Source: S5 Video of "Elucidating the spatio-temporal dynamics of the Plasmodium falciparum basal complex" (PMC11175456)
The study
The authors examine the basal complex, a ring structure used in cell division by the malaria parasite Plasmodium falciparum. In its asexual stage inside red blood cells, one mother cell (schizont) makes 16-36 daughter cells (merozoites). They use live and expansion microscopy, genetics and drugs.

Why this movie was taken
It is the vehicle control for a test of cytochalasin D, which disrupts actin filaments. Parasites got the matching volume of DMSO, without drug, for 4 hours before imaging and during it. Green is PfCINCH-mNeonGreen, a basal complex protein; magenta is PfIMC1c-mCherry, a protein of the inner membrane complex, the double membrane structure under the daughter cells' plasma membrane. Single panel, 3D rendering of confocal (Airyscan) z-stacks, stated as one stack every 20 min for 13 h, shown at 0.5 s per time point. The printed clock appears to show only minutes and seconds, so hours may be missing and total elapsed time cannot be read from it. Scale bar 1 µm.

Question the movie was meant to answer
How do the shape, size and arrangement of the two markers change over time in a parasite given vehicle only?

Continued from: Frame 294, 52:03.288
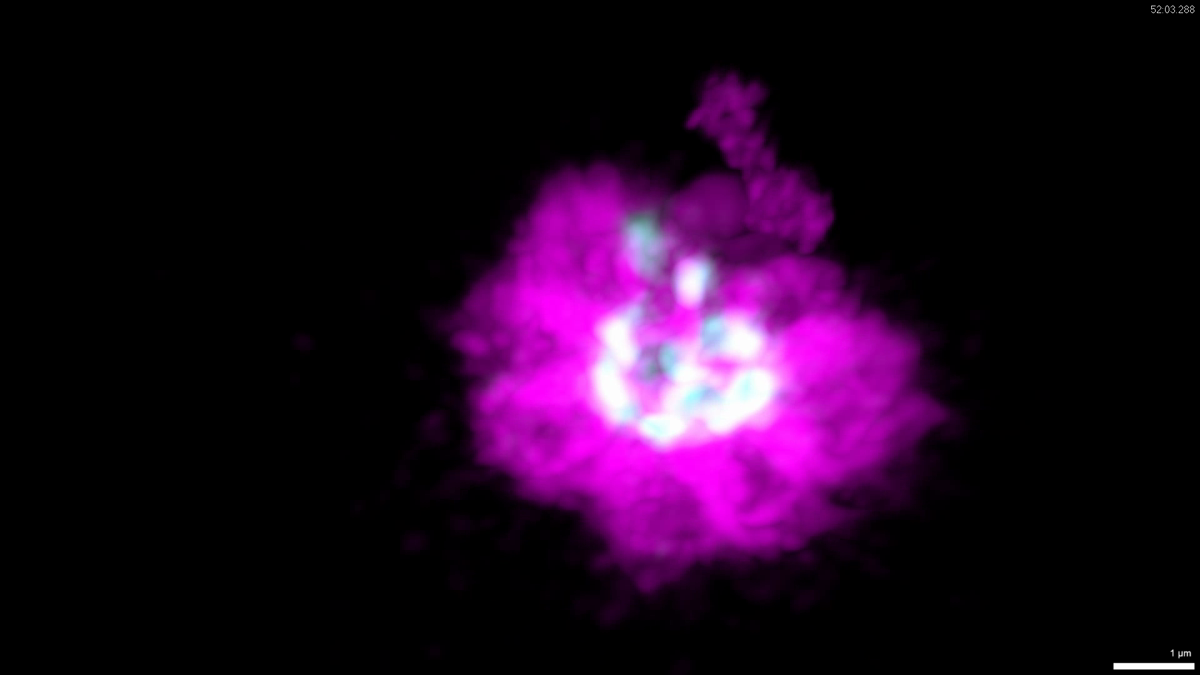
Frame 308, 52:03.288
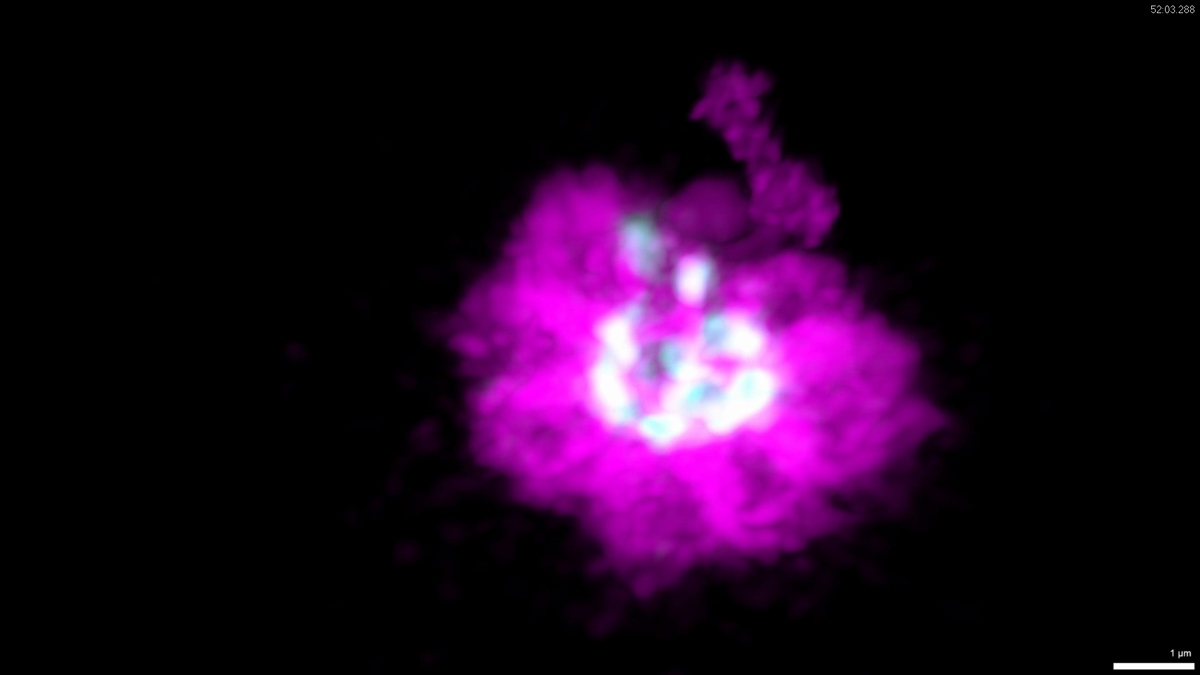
The schizont itself has not advanced: the clock is unchanged, and the daughters and rod shift only slightly and smoothly, so this is the same time point seen from a slightly different angle.

The tilt tests the last reading a little. The compact PfCINCH patches keep their sizes and none opens into a wide loop, as expected of tightened basal complexes, but the angle changed too little to exclude edge-on open rings. A dark spot about 0.3 µm across remains in the core; it could be a ring still open or residual cytoplasm between rings. In the notch, the bright spot and the fainter patch move slightly apart, which supports two basal complexes at different depths.

The rod shifts relative to both the daughters and the smooth round body, so these probably lie at different depths, and the round body's contact with the rod may be only overlap. IMC1c still surrounds the core with its lobed margin, and the daughters remain together.

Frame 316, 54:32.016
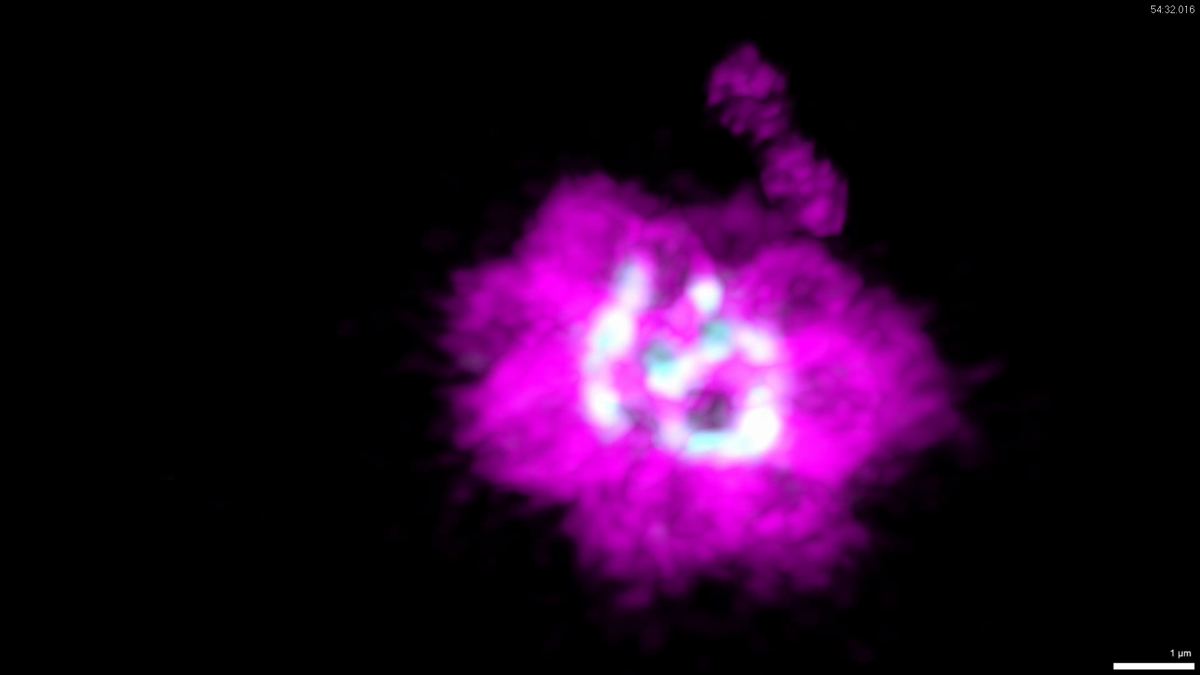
The schizont's merozoites are becoming individually recognisable, probably late in segmentation, with their basal complexes still facing a shared middle. IMC1c now outlines rounded lobes roughly 1 µm wide, several with dimmer centres on the upper and side flanks, as expected when looking into the hollow IMC of single daughters. The whole group still spans about 6 µm, so this is better separation, or a more end-on view, rather than growth.

The compact PfCINCH patches have rearranged into arcs in one time step. One arc, about 2 µm long, now includes PfCINCH near the notch; it is probably a row of neighbouring basal complexes. Several patches surround a dark space about 0.5 µm wide, which could be residual cytoplasm between tightened rings or one ring still open. Regrouping into bands weakens my earlier reading that separated patches marked constriction, and closure remains unproven. The daughters stay clustered, with no egress.

The smooth IMC1c body beside the rod has lost its round outline, but smooth IMC1c still fills the notch, so it has been re-imaged or overlapped rather than lost. The rod is now clearly two-lobed, so its waist has persisted.

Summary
The schizont divides by building an IMC under each merozoite's membrane, starting at its apical end, with a basal complex ring on the growing edge. In this vehicle-treated cell, PfCINCH first marked open rings mostly about 0.8–1.2 µm across, spread over roughly 6 µm with little IMC1c (02:28), close to the widest reported mean of 0.96 µm (PMC10317984). Between about 05:00 and 20:00 the rings stayed open while IMC1c built up on and around them, and the daughters alternated between cup and rosette layouts, probably because the parasite turned. By 27:16 the rings formed a honeycomb about 3 µm wide, flanked by IMC1c. By 39:39 the core was about 2.5 µm wide inside a 5.5 µm IMC1c zone, which fits basal complexes moving inward with IMC behind them. Openings then shrank or filled in, and by 54:32 PfCINCH formed compact patches and arcs within lobed IMC1c. The movie ends before egress. The 22 clock readings are evenly spaced by 2 min 29 s, which doesn't fit the stated 20 min interval (about 7 h in all), so they give order, not elapsed time.

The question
The movie answers this largely for arrangement and partly for size. PfCINCH goes from a dispersed set of open rings to a compact central group, with its covered area falling from about 11 to 5 µm², and most steeply between 34:42 and 39:39. IMC1c goes from weak patches to a zone about 1.5 µm deep around that core. Compared like for like, ring outlines stay near 0.75–0.9 µm until about 29:44 and reach roughly 0.45–0.65 µm at 42:08. Over the last two of those steps (37:10 to 42:08) four rings could be matched; on average their outlines fell from 0.65 to 0.5 µm and their openings from 0.3 to 0.2 µm. Later, edge-on views and saturated signal hide their shape, so complete closure isn't shown. The sequence fits normal segmentation progressing under vehicle. In the paired cytochalasin D movie, open rings also give way to compact PfCINCH spots within lobed IMC1c, so nothing in this pair of single cells shows that actin filaments are needed for narrowing, but one cell each can't settle it.

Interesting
First, IMC1c seems to arrive after the rings have opened. It rose about eightfold over the rings through the movie while the rod dimmed by about a fifth, so display gain doesn't explain it. Two other vehicle controls from this study also show wide rings with almost no IMC1c at first, and P. berghei IMC1c joins the pellicle after it has formed in ookinetes and sporozoites (PMC4200347). Early IMC1c weakness is therefore poor evidence of short IMC. Confidence is moderate. A second, early IMC marker imaged with IMC1c would test it.

Second, the basal complexes may not contract in step. Between 39:39 and 42:08 two matched rings fell to about 0.44 µm while another stayed near 0.65 µm. PfCINCH near the notch also stayed apart from the core around 37:10–52:03, but there it lies among smooth, dim IMC1c bodies that are probably deeper daughters, so depth may explain it. Confidence is low, because tilt could explain the sizes too. Tracking every ring's fitted 3D diameter would test this.

Third, the CINCH-negative rod, fairly even at 02:28, was two-lobed by the end. It could be a gametocyte or another neighbouring parasite changing shape, or fragmenting or autofluorescent debris. Confidence in the shape change is moderate, in its identity low. Gametocyte markers, a DNA stain and unlabelled parasites would help.

